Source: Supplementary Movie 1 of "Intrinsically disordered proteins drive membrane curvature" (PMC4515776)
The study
The authors bind purified, histidine-tagged domains of the endocytic adaptor proteins Epsin1 and AP180 to artificial lipid membranes and test what the domains do to membrane shape. They compare disordered C-terminal domains (CTDs), which lack a fixed three-dimensional structure, with the folded ENTH domain of Epsin1. Other experiments use live cells.

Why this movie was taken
It is part of the giant unilamellar vesicle (GUV) assay. This is a cell-free preparation: a GUV of 95 mol% POPC and 5 mol% DOGS-Ni-NTA, a lipid that binds histidine tags, incubated with 5 µM Epsin1 CTD. The protein is labelled with the dye Atto488 (green), so green shows where the protein is, including on the membrane; no separate lipid dye is described. Single panel, single colour, spinning disc confocal fluorescence. Frames are about 200 ms apart, 20 frames (about 4 s), playing in approximately real time. No clock is printed. Scale bar (white, lower left) 10 µm.

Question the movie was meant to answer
When this disordered domain is bound to the vesicle, what is the shape of the membrane, and does it change over seconds?

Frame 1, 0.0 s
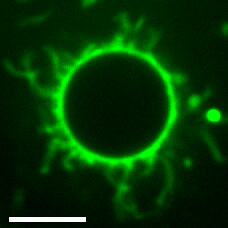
Epsin1's disordered C-terminal domain has coated this vesicle, whose membrane already bears many outward protrusions, so the movie opens after the shape change began. The system has only two working parts: a fluid bilayer of POPC with 5 mol% DOGS-Ni-NTA, and the Atto488-labelled domain held to the nickel lipids by its histidine tag. In cells Epsin1 helps bend membrane at clathrin-coated pits, an activity usually credited to its folded ENTH domain, which inserts a helix into the bilayer [PMC7722716]. Here ENTH is absent, so the test is whether a tethered, unstructured chain can shape membrane by itself. Such chains sweep out large volumes; crowded on the outer face, they should repel one another and gain room if the membrane curves outward, probably the driving force here.

The protein forms a continuous rim around a roughly 14 µm vesicle. The lumen is no darker than the clear bath beside it, so it does not by itself prove that protein was kept out; an unequal load on the two faces is inferred from the assay and from the direction of the tubules. These thin, curved, sometimes apparently branched tubules reach up to about 8 µm from the rim, and none clearly points inward, fitting pressure from the outer side. Their bent paths suggest flexible tubes. Separate rods and bright round bodies nearby may be detached membrane, other vesicles or protein aggregates, or tubules joined outside the focal plane.

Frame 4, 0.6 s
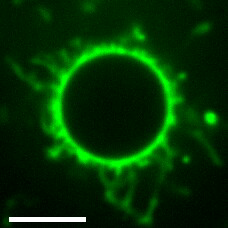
The vesicle's protein-coated tubules are writhing on a sub-second timescale, while the membrane that bears them keeps its overall shape. On the flank facing the small bright body, one blurred bump resolves into two linked protrusions by 0.2 s, then two prongs, then a stub and an isolated spot. That spot is more likely a tubule crossing the focal plane than a bud pinching off. A second, dimmer body between the vesicle and the bright one fades from 0.4 s, probably for the same reason. On the lower side, a long arch persists but sharpens from a smooth curve into an angular bend; it could be one looped tubule or the ends of separate tubules overlapping.

No motor or energy source is present, so thermal motion and perhaps slight fluid flow probably drive this. A fluid membrane tube tens of nanometres wide should bend easily over a few micrometres, which matches these contours.

The body stays round at about 14 µm, so there is no sign of large-scale membrane transfer. The lumen does not brighten, but the bath is about as dim, so leakage would not show this way. Tubules persist without an external pull, consistent with bound protein stabilising outward curvature, though this interval cannot isolate crowding as the cause.

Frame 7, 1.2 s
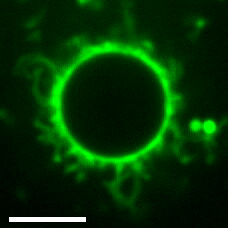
The vesicle's tubules swing through the focal plane as floppy, fluid tubes, while the Epsin1 CTD-coated body keeps its round outline. At 0.8 s the lower arch resolves into separate long tubules, one hooked and nearly 9 µm long. By 1.0 s that hooked tubule is reduced to a faint stub and a dim spot near its former tip, which suggests tilting out of focus rather than retraction or scission. By 1.2 s the lower tubules outline a loop, and others curl beside the opposite flank.

Such slack curves mean the vesicle is not pulling its tubules straight, as expected if bound CTD makes their high curvature the preferred state. They need not mean a slack vesicle: the body shows no visible undulation, and in other vesicles spontaneous curvature, the bend an asymmetric membrane prefers, itself generates tension while the tubes stay flexible [PMC6465328].

A second bright body is clear beside the first at 1.2 s, where a dimmer one had faded from view earlier, while the first stays similar in size. It probably drifted back into focus; division is not supported. A thin strand now runs outward from the first body, suggesting that it carries membrane.

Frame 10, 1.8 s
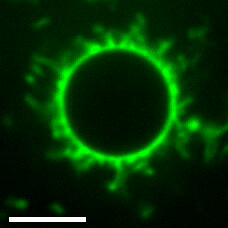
Epsin1 CTD-coated tubules keep their roots on the vesicle while their outer ends sweep around. The clearest case is on the lower side, where the loop of 1.2 s becomes a forked stalk at 1.4 and 1.6 s, then a stalk with a bright tip at 1.8 s, its base holding nearly the same place on the rim. The fork could be a true three-way membrane junction or two tubules crossing.

On the left flank, long curls break into short segments and dots, probably as tubules weave through the thin focal plane. The upper side changes from a blurred fringe to distinct stubs of 1 to 3 µm. They more likely swung into view than grew, because haze already lay there; the vesicle's diameter cannot settle this, since a few narrow tubules hold far too little membrane to change it measurably.

The two bright bodies come to touch at 1.4 and 1.6 s, and strands several micrometres long run from the outer one. By 1.8 s only the inner body remains compact, and a branching strand takes the outer one's place. Motion in depth explains this better than division, and the outer body is probably tubulated membrane seen folded or end-on.

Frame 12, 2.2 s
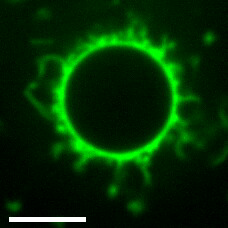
The left flank now supports reading the earlier dots and short rods as fragments of continuous tubules. By 2.0 s a faint arch and a straighter rod emerge, and by 2.2 s the arch is about 5 µm long, while the rod belongs to a hooked tubule of nearly 7 µm rooted lower on the rim. Their free ends nearly meet, so they could be one long loop passing out of focus or two separate tubules. Bends this tight over a few micrometres fit a narrow, fluid tube shaped by thermal motion.

On the right, a short slanted tubule swings outward into a thin strand of about 3 µm while its root stays nearly fixed. The lower stalk fades and its bright tip appears detached, but its base persists, so tilting is likelier than scission.

The remaining bright body leaves view, and its branching neighbour bends and breaks up in the focal plane. The vesicle itself drifts by about half a micrometre, carrying its tubules with it, and stays round, its section through focus about 13.8 µm wide. Some of the tubules' coming and going is therefore probably motion of the whole vesicle relative to the focal plane.

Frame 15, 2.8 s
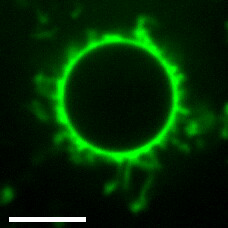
The lower bright body now looks like part of a tubule rather than separate debris. At 2.2 s it seemed free, but by 2.8 s a thin strand of about 5 µm runs from it toward the vesicle. A tubule coiled or turned end-on, or a small swelling at its tip, would concentrate Epsin1 CTD signal this way. The neighbouring stalk is clear again at 2.4 and 2.6 s, pointing to its bright tip, which weakens the scission reading further.

On the upper right flank, separate stubs give way to a bright wedge at 2.6 s, then a thick, hooked protrusion by 2.8 s. Several tubules probably overlap there, though roots sliding together through the fluid bilayer could look similar. On the right, the 3 µm strand vanishes by 2.4 s, just as a straight tubule about 5 µm long shows lower on that flank, pointing at the fragments beyond; it is gone by 2.6 s. Such brief full-length views fit tubules sweeping through the focal plane.

The body stays round, but its section has widened to about 14.0 µm from 13.4 µm at 1.0 s. A shift of vesicle or focus toward its widest plane is the likeliest cause. Growth by taking up tubules would need far more tubule membrane than is seen to disappear, and the vesicle remains tubulated throughout.

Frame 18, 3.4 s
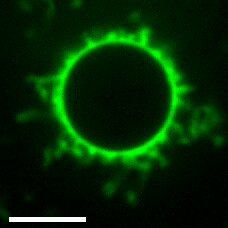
The membrane beside the vesicle's right flank now looks less like a compact aggregate and more like a tangle of Epsin1 CTD-coated membrane. A bright spot with a diffuse haze at 2.8 s becomes a chain of lumps at 3.2 s, then an open, ring-like mesh about 4 µm across at 3.4 s. At 3.0 s a short strand bridges the gap from a stub on the rim to the tangle's near edge, and it thins at 3.2 s and is lost by 3.4 s. The tangle may therefore be folded tubules still rooted on the vesicle, turning through focus; a small tubulated vesicle that only touches it remains possible.

The thick upper-right protrusion resolves at 3.0 s into one hooked tubule, so overlap of several probably explained only its broad base. Its outer part then fades, leaving a 2 µm stub and a dim spot beyond, as tilting would. On the left flank, loops open into a forked strand, while the lower bright tip stays as its stalk dims.

The vesicle stays round at about 14 µm, so the tubulated state persists while thermal motion probably reshapes individual tubes.

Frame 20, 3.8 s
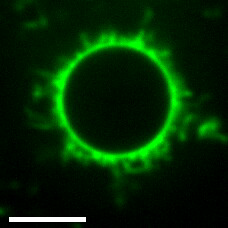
The Epsin1 CTD-coated vesicle ends the movie still tubulated, with its tubules continually rearranging. Beyond the right flank, the open mesh thins to an arc at 3.6 s and becomes a compact bright body with a trailing strand at 3.8 s, about 3 µm across. If this is one object, the compact and open forms are probably views of the same folding membrane tangle, making a solid protein aggregate less likely.

On the lower side, a flattened band opens into a loop about 3 µm wide against the rim, either one tubule curling back or two crossing. The bright tips below fade, leaving a faint stalk of several micrometres, as tilting would. The upper-right stub blurs, then returns as a pointed wedge.

Over 4 s the vesicle has drifted by about a micrometre and its section has stayed round at 13.4 to 14.0 µm, a spread better explained by movement relative to the focal plane than by swelling. The bound disordered domain thus coexists with stable outward tubulation and fast shape fluctuations. Crowding remains the probable driver, but tubule formation itself was not filmed, so its cause needs the comparison experiments.

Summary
Epsin1's disordered CTD, held to nickel lipids by its histidine tag, coats a fluid bilayer, presumably on its outer face only. The crowded chains probably repel one another and gain room when the membrane curves outward. The vesicle was already tubulated at 0.0 s, with curved, apparently branched tubules reaching up to about 8 µm from a round body about 14 µm across. At 1.2 s the lower tubules outlined a loop; at 2.2 s an arch and a hooked tubule stood on the left flank; at 2.4 s a 5 µm tubule showed briefly on the right; at 2.8 s a thin strand ran from a bright body toward the vesicle. A nearby membrane tangle seemed bridged to the rim at 3.0 s and was a compact body with a strand by 3.8 s, when a small loop lay against the lower rim. Thermal motion, perhaps with slight flow, probably drove these rearrangements. The body stayed round while drifting about a micrometre; its section varied only between 13.4 and 14.0 µm, probably because it moved relative to the focal plane. Apparent shortening or detachment was usually better explained by tubules leaving focus, so growth, retraction and scission were not established.

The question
The movie clearly answers both parts for this vesicle. With CTD bound, the membrane is a round body bearing many flexible outward tubules (0.0 s, and every frame shown). Individual tubules change between frames 200 ms apart, and most of the resemblance that is lost goes within about a second; comparing 1.2, 2.2, 2.8 and 3.8 s shows loops, hooks and stubs replacing one another. The round body and the tubulated state persist for 4 s. Some of the apparent change is motion through focus, so how far each tubule truly deforms is less certain. The movie only partly supports the wider idea that disorder causes curvature: tubule onset, untreated vesicles and a folded-domain comparison are absent. Untreated vesicles matter, because some charged vesicles form tubes without protein, though there the tubes point inward [PMC6081385]. Outward tubules also do not single out disorder, since crowded folded proteins such as GFP can tubulate vesicles too [PMC9704533].

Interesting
1. Slack tubules surround a body with no visible undulation (1.2, 2.2 s). Floppy tubules need not mean low tension: a preferred curvature can hold tubes at their own width and keep the body taut. I am moderately confident. Micropipette aspiration could raise tension stepwise while tubule length is measured; the tension at which tubules are absorbed would report the strength of that preferred curvature.

2. Some tubules appear branched (left flank at 0.0 s; lower stalk at 1.4 to 1.6 s). True three-way junctions would mean tubules can fuse, split or share a root; crossings would mean neither. Confidence is low from one plane. Fast volumetric or super-resolution imaging with a lipid dye could tell them apart.

3. Bright bodies sit at a tubule's end (2.8 s) or beside the vesicle with strands of their own (1.2 to 1.6 s). They could be coiled membrane, terminal swellings or small vesicles; protein aggregates are not excluded for all of them. I am fairly confident that some contain membrane, but unsure of their structure. A lipid dye would test for membrane, protein-to-lipid ratios for CTD enrichment, and photobleaching for continuity with the vesicle.

